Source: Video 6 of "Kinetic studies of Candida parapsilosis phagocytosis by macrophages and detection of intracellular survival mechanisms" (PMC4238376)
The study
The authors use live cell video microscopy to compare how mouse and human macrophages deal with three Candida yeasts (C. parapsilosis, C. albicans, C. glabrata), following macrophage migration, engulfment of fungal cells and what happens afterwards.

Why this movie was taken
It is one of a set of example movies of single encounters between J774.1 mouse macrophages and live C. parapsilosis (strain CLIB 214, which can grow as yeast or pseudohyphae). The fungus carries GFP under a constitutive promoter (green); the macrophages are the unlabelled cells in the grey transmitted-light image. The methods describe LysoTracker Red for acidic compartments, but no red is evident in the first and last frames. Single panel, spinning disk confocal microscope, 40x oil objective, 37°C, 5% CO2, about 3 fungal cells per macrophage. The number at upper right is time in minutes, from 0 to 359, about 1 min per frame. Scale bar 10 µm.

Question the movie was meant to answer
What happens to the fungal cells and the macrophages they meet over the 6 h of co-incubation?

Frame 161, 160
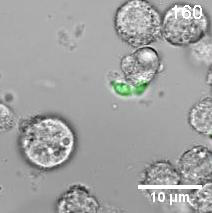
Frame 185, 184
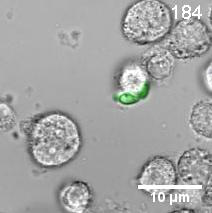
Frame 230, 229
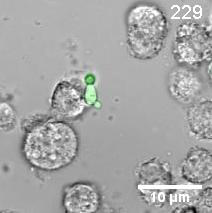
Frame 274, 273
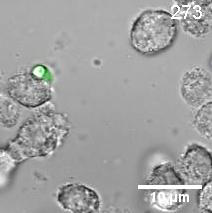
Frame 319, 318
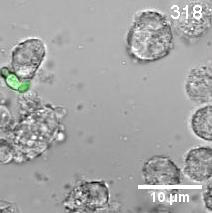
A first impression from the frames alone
Growth of the expelled chain nearly stops although its GFP persists. Frames show: the first daughter grew to about 2 µm by minutes 43-47 inside the host, close to the free yeast's pace. The terminal bud is already about 1 µm at 139 and still only about 1.2 µm at 318, with a small dim tip at 359. The first daughter also shows no clear enlargement and no bud of its own. Inference: the fungus survived but was arrested, perhaps by delayed phagosomal damage, folding injury, contact with the host, or nutrient loss. Retained cytoplasmic GFP would miss this state, so it could be scored simply as survival.

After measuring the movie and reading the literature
Expelled yeast stops budding but stays green
One yeast pair pushed out of a mouse macrophage kept its green colour but showed no lasting growth of its small new bud for over three hours; because a yeast in a sister movie had already stalled before any macrophage took it up, expulsion need not be the cause.

The test that would decide the cause, a free yeast followed late in the same dish, cannot be run: the only one drifts out by about minute 53 and only slivers of green appear later. What follows rests on one expelled chain in one movie.

A mother yeast makes a daughter inside a macrophage, and at frame 140 the pair lies at the host's edge with a bud at the mother's far end. Thereafter the bud looks about 1 um in every in-focus view to frame 332. Its measured length is 1.36 um at 140-159 and 1.55 um at 340-359. It is not perfectly flat: the median climbs to 1.65 um at 240-259 before returning to 1.35-1.55 um, the 260-279 views are tilted, and a cruder split of the outline gives unstable areas. Slow growth is therefore possible; growth like the free neighbour's is not seen. That neighbour's bud went from 1.64 x 0.95 to 2.39 x 1.88 um in about 30 minutes. The daughter grew inside the host from 3.0 to 4.7 um2 between frames 42-55 and 140-159, then no further, so the first reader's account of it as grown by minute 47 needs amending. GFP persists, with about 10% lower overlay intensity.

Is expulsion the cause? In S2 a yeast's bud does not enlarge for 60 minutes before uptake. In S4 a free yeast appears not to bud from frame 40 to 300, by eye only. With the growing S6 yeast, 2 of 3 followable free yeasts stalled. Against a general arrest, both S4 internal pairs enlarged, one then levelling off, and the S5 pseudohypha lengthened by eye, though its segmented area did not change. Stalling thus occurs without expulsion in at least one measured cell. A non-specific stall is my choice at about 50%; lasting phagosomal damage (30%), host contact and death with retained GFP remain open, and none was tested.

The source counts exocytosis as a survival mechanism and shows this movie in Fig 9E to 202 min; the supplement notes budding, not its halt. The nearest opened paper reports normal hyphal growth of C. albicans after expulsion from the same macrophage line; non-division inside macrophages is known for C. glabrata. What is left as new is one measured case, a modest caution against reading 'green and outside' as 'thriving'.

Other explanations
(1) Lasting damage or fungistasis from the macrophage, 30%. FOR: this cell made a daughter and started a bud inside, then stalled; its free neighbour grew; macrophages restrain division of another yeast (PMC5964189). AGAINST: the S2 yeast stalled before uptake, and S4 and S5 fungi grew inside hosts. The time of the stall is unknown, since the bud is first clearly seen at about 1 um at frame 140. No stress or viability marker. (2) Continuing host contact, 10%: the pair stays beside or on the macrophage to frame 360 and partly overlaps it at about 175-190 and 262-304; full release is not proved. No detached chain to compare. (3) Death with retained GFP, 7%: outline and green persist 220 min, which does not prove life. (4) Measurement or optical-axis growth, 3%: many orientations show a bud of about 1 um, but the bins are small, the median length rises 1.36 to 1.65 um before falling back, and the watershed gives unstable areas. A splice is unlikely; the clock runs continuously in the frames viewed.

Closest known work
Nearest opened: PMC3430864, C. albicans expelled from J774.1 macrophages; same event and host line, but the hypha went on extending at normal rates. Opened in passages: PMC5964189, C. glabrata inside peritoneal macrophages did not divide for up to 16 h unless Syk was blocked; same non-dividing state, but intracellular, another species, dye dilution. Source PMC4238376 (opened in part): this movie without the measurement. Not opened, abstracts only: PMC3658268 (S. cerevisiae daughters arrest in low metal), PMC9302974 and PMC5900056 (Cryptococcus expulsion). Left as new: one measured case of a C. parapsilosis bud not growing after release. Five searches, titles and abstracts only.

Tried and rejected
Three-part watershed of the bud: unstable, 1.4-2.7 um2 late and 0.4-2.8 um2; kept as a counter-result, not as the main measure. Fall in chain area as true shrinkage: rejected, intensity falls and focus varies. First long script returned nothing. S4 free yeast: mask gave 1.8-3.1 um2 fragments, unusable. S5: mask gave flat area although lengthening is visible; so area alone failed as a growth control there. S2 inside the host: bud areas 1.7-6.3 um2, unstable; pair area fell 26.4 to 21.8 um2, so only its free phase is relied on. S7 free yeasts: none can be followed as one cell. S8: viewed at six times, not measured. Late free yeast in S6: slivers at the edge only.

